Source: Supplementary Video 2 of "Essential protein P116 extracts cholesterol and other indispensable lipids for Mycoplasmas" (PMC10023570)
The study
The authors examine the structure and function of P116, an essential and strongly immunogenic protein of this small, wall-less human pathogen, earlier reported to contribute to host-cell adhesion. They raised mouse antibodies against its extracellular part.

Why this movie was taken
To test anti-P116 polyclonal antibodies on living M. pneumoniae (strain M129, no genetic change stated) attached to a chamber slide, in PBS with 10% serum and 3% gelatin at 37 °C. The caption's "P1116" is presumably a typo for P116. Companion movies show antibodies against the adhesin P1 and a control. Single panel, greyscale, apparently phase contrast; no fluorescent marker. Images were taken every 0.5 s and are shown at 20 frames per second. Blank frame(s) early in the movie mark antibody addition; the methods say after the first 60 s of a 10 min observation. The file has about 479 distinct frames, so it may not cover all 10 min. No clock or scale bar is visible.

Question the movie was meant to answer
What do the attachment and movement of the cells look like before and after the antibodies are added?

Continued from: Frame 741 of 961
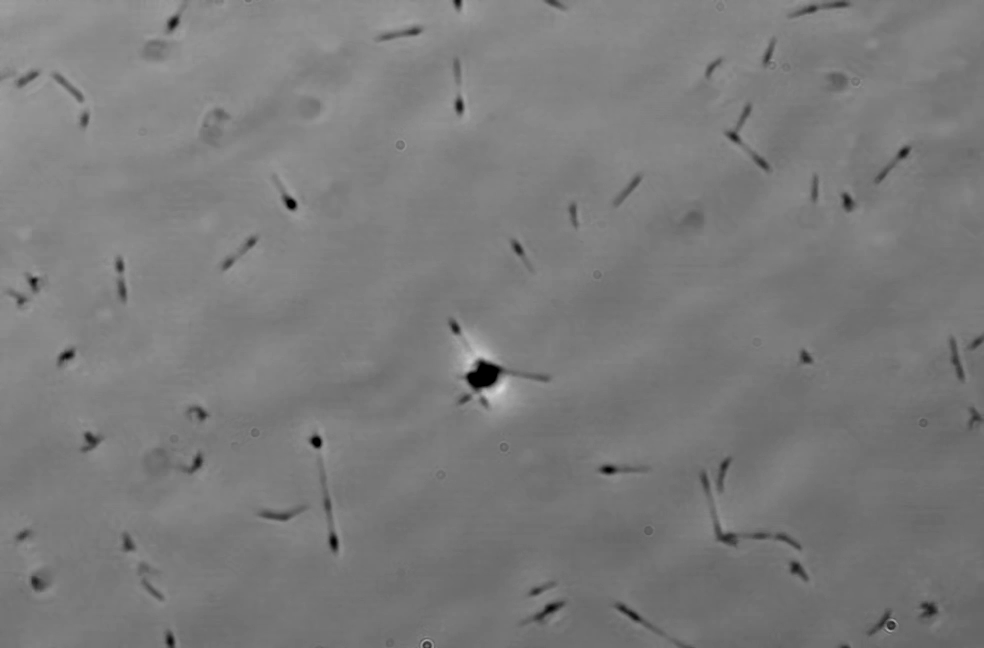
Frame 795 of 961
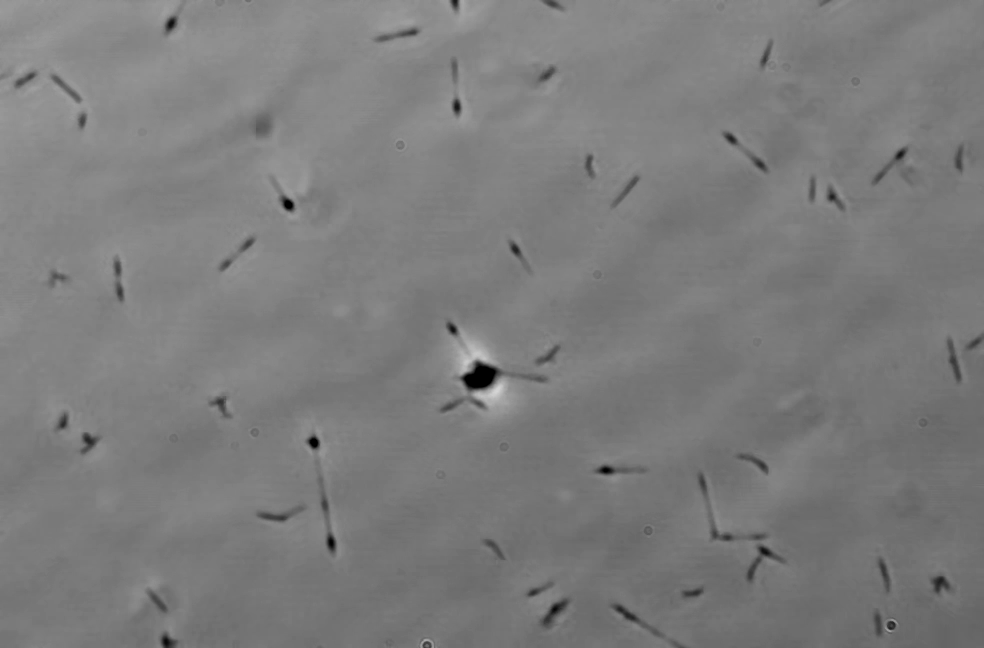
Most cells still hold or glide about 2 min 40 s after the probable antibody addition, but one former holder probably lets go. The rod near the lower round body, swung and then curled shortly before, turns from sharp to a blurred disc within half a second and is gone in the next view. That fits lift-off, though a single case could be spontaneous.

The crooked cells still have traction. Near the three-armed body at the left side, one follows a looping path past it and back, about a cell length every 2 s, changing from C- to Y- to T-like outlines. Such a smooth turn favours gliding over passive drift. Another, near the edge, shifts back and forth within roughly a cell length, which suggests weaker or poorly directed grip. Antibody could cause this, but flexible turning or stuck-together cells could look similar.

Straight rods, the dumbbell and the threaded round body hold. Partners exchange: the V-shaped pair loses its outer chain, while the cell beside its upper arm glides off and then rests, bent, for several seconds. A forked cell caps the clump's extension and leaves, so contacts remain reversible. Attached cells are still about as numerous.

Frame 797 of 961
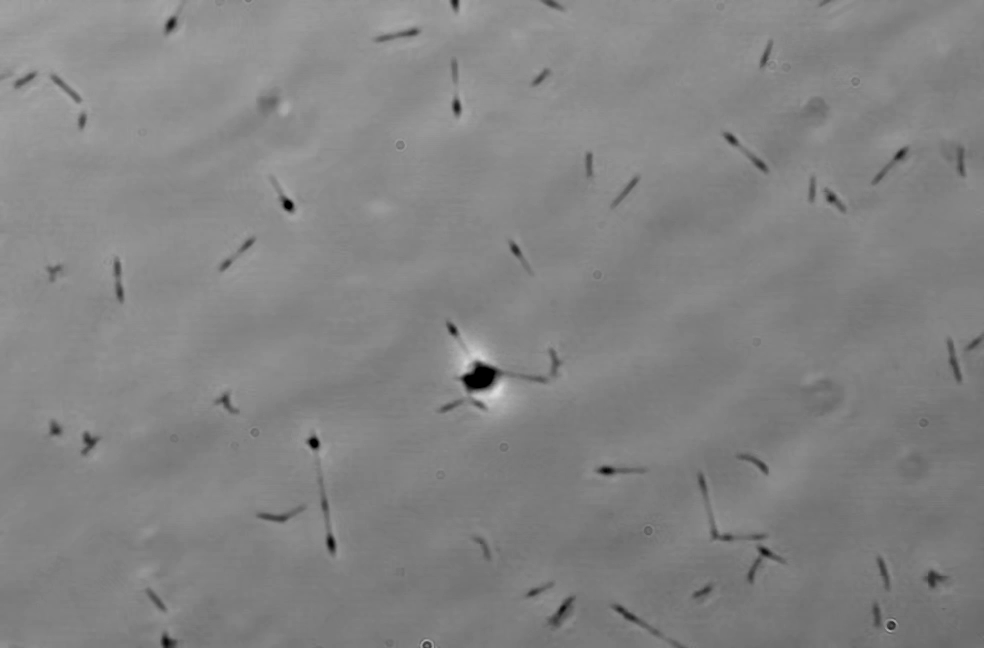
The cells keep both grip and traction over this half second, and the difference between gliders and holders is especially clear. Beside the clump, the forked cell swings from a slant to nearly upright and reaches the tip of the clump's extension, which does not move. A turn that leaves its new neighbour undisturbed suggests the cell pivots on its own adhesins, although one arm may be held while another pulls.

Elsewhere, a bent rod straightens almost in place, a short rod near the lower edge rotates, and a curved cell advances by roughly a third of its length. The crooked cells change outline and shift only slightly, consistent with traction at few points, but too briefly to show weakening by antibody.

The threaded round body, V-shaped pair and dumbbell hold while blurred bodies drift past, so fluid motion is not dislodging attached cells. No cell visibly lifts off.

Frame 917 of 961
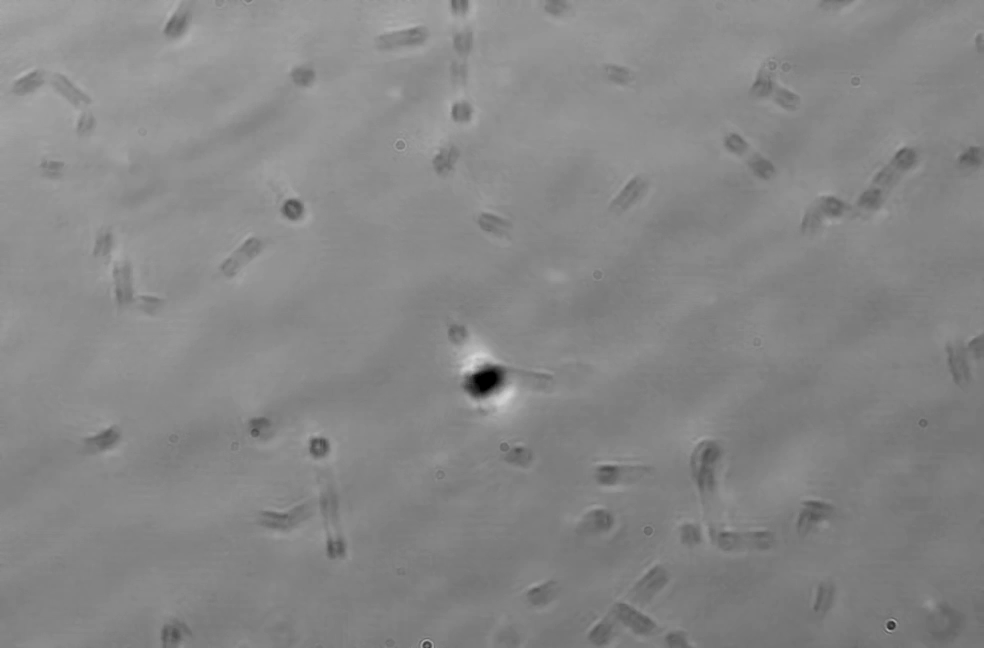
About 3 min 10 s after the probable antibody addition, crooked cells can still glide well. Over about 25 s, one forked cell sweeps in a smooth arc from left of the clump to the long-resting rod above it, covering several cell lengths. Others move in different directions, so drift is unlikely, and a crooked outline alone need not mean weak traction, as I suggested earlier. In contrast, two compact cells near the left edge come together and stay almost still, either stuck to each other or stalled.

The long-resting rod stirs just as the forked cell passes its dense end: it bends, pivots and then creeps off its place, sharp and in contact with the glass until the final blur. A holder can therefore regain movement, perhaps when a neighbour nudges it, rather than only drop off. Contacts still exchange elsewhere. The forked cell at the clump's extension separates, touches the tip again and leaves, while a rod reaches the V-shaped pair's upper arm and crosses it.

Compact, partly blurred cells become commoner, possibly reflecting looser attachment or clumping by antibody, although crooked and forked gliders also occur in the companion control movie. The final field-wide blur is defocus: the threaded body, dumbbell and V-shaped pair remain, so grip has not broadly failed.

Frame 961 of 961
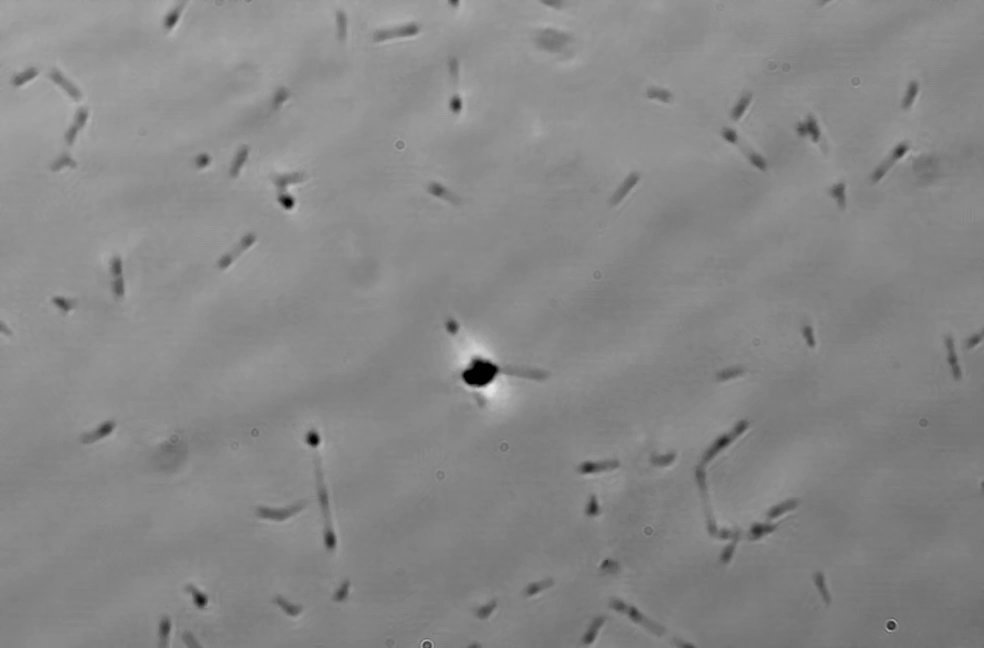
The cells still grip and glide when the recording ends, about 3 min 20 s after the probable antibody addition. A cell beneath the clump curves to the tip of its extension, folds around it, travels along it toward the clump, then is no longer distinguishable. Another leaves the V-shaped pair, docks on the nearby tailed rod, moves along it and parts from its dense end, while others gather on the pair's lower arm. Attachment is still reversible, against lasting cross-linking by antibody.

With focus restored, most cells are slender, so defocus exaggerated the compact shapes I described last; only some cells remain compact. A compact body left of the threaded body appears suddenly, drifts about a cell length each half second and blurs, so it is probably a suspended cell or debris passing close to the glass, not an attached cell letting go.

Visible cells are only slightly fewer than before addition, but those moving at any moment are down by about a third. The drop was gradual and the movers are about as fast as before, so it could be a mild antibody effect, pausing, or ordinary variation. Anti-P116 therefore causes no rapid, general failure here, suggesting that surface grip does not depend mainly on the P116 sites it covers. Binding itself is unseen, and slower effects could follow.

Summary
*Mycoplasma pneumoniae* is a wall-less pathogen that, in other work, grips surfaces with adhesins at a polar attachment organelle and glides by repeated binding and release. From 0 to about 35 s, free cells glided and turned on the glass, while the clump, dumbbell, V-shaped pair and several rods held still. A white view at about 35.5 s, then dim and black views to 37 s, probably mark antibody addition; the methods say 60 s, so the clip may be trimmed or its frames spaced more than 0.5 s apart. Attached cells survived it, and gliding continued after light returned.

Traction kept rearranging contacts. A long thread joining two bodies snapped between its ends at about 85 s, and both stumps recoiled. Other cells docked, pulled apart and left again. Some gliders paused, mainly around 125–155 s, and some holders later moved: one rod swung, curled and probably lifted off at about 185 s, and another crept away in contact with the glass near 225 s. At about 240 s, visible cells were only slightly fewer than before addition, and several early holders remained in place.

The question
Before addition (frames 3–141), most cells are attached and separate; many glide in different directions while others stay anchored. After addition (frames 151–961), both behaviours persist for about 3 min 20 s. Cells moving at any moment fall gradually from about 30 to about 18, while those that move keep similar speeds. The control also varies about twofold and ends low, so this fall cannot be assigned to anti-P116. I see no rapid, general detachment or arrest, only pauses and one probable lift-off.

The companion anti-P1 movie shows what a strong effect looks like: moving cells fall from about five per view to almost none within about 2.5 min of its blank, while stationary cells stay. Elsewhere, P1 antisera took about 4 min to stop half of the cells (PMC11984735). Anti-P116 causes nothing comparable here. Slower or modest effects remain possible, and because antibody binding is unseen, the negative result also needs proof of binding.

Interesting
Some rods and the dumbbell hold almost the same place for four minutes, before and after addition, while neighbours glide; similar holders occur in the control and anti-P1 movies. They could be firmly anchored, in a non-gliding stage of the division cycle, or unhealthy. The persistence is certain, its cause is not. Tracking cells with a labelled attachment-organelle protein and a viability dye would distinguish these.

The long thread broke along its length, and its stump stayed on the dense body to the end, where passing cells repeatedly touched it. I am confident of the rupture and recoil, but unsure whether the thread was a division bridge or a membrane tether. Membrane and DNA labels with electron microscopy could test this.

Gliding cells repeatedly dock on other cells' tips, move along them and leave, and one docked cell drew a chain to about twice a rod's length before coming off. Adhesins may transiently bind neighbouring cells, or this may be chance contact. I am confident of reversibility, unsure of attraction. Compare contact rates with simulated random encounters, and with adhesin mutants that retain some motility.

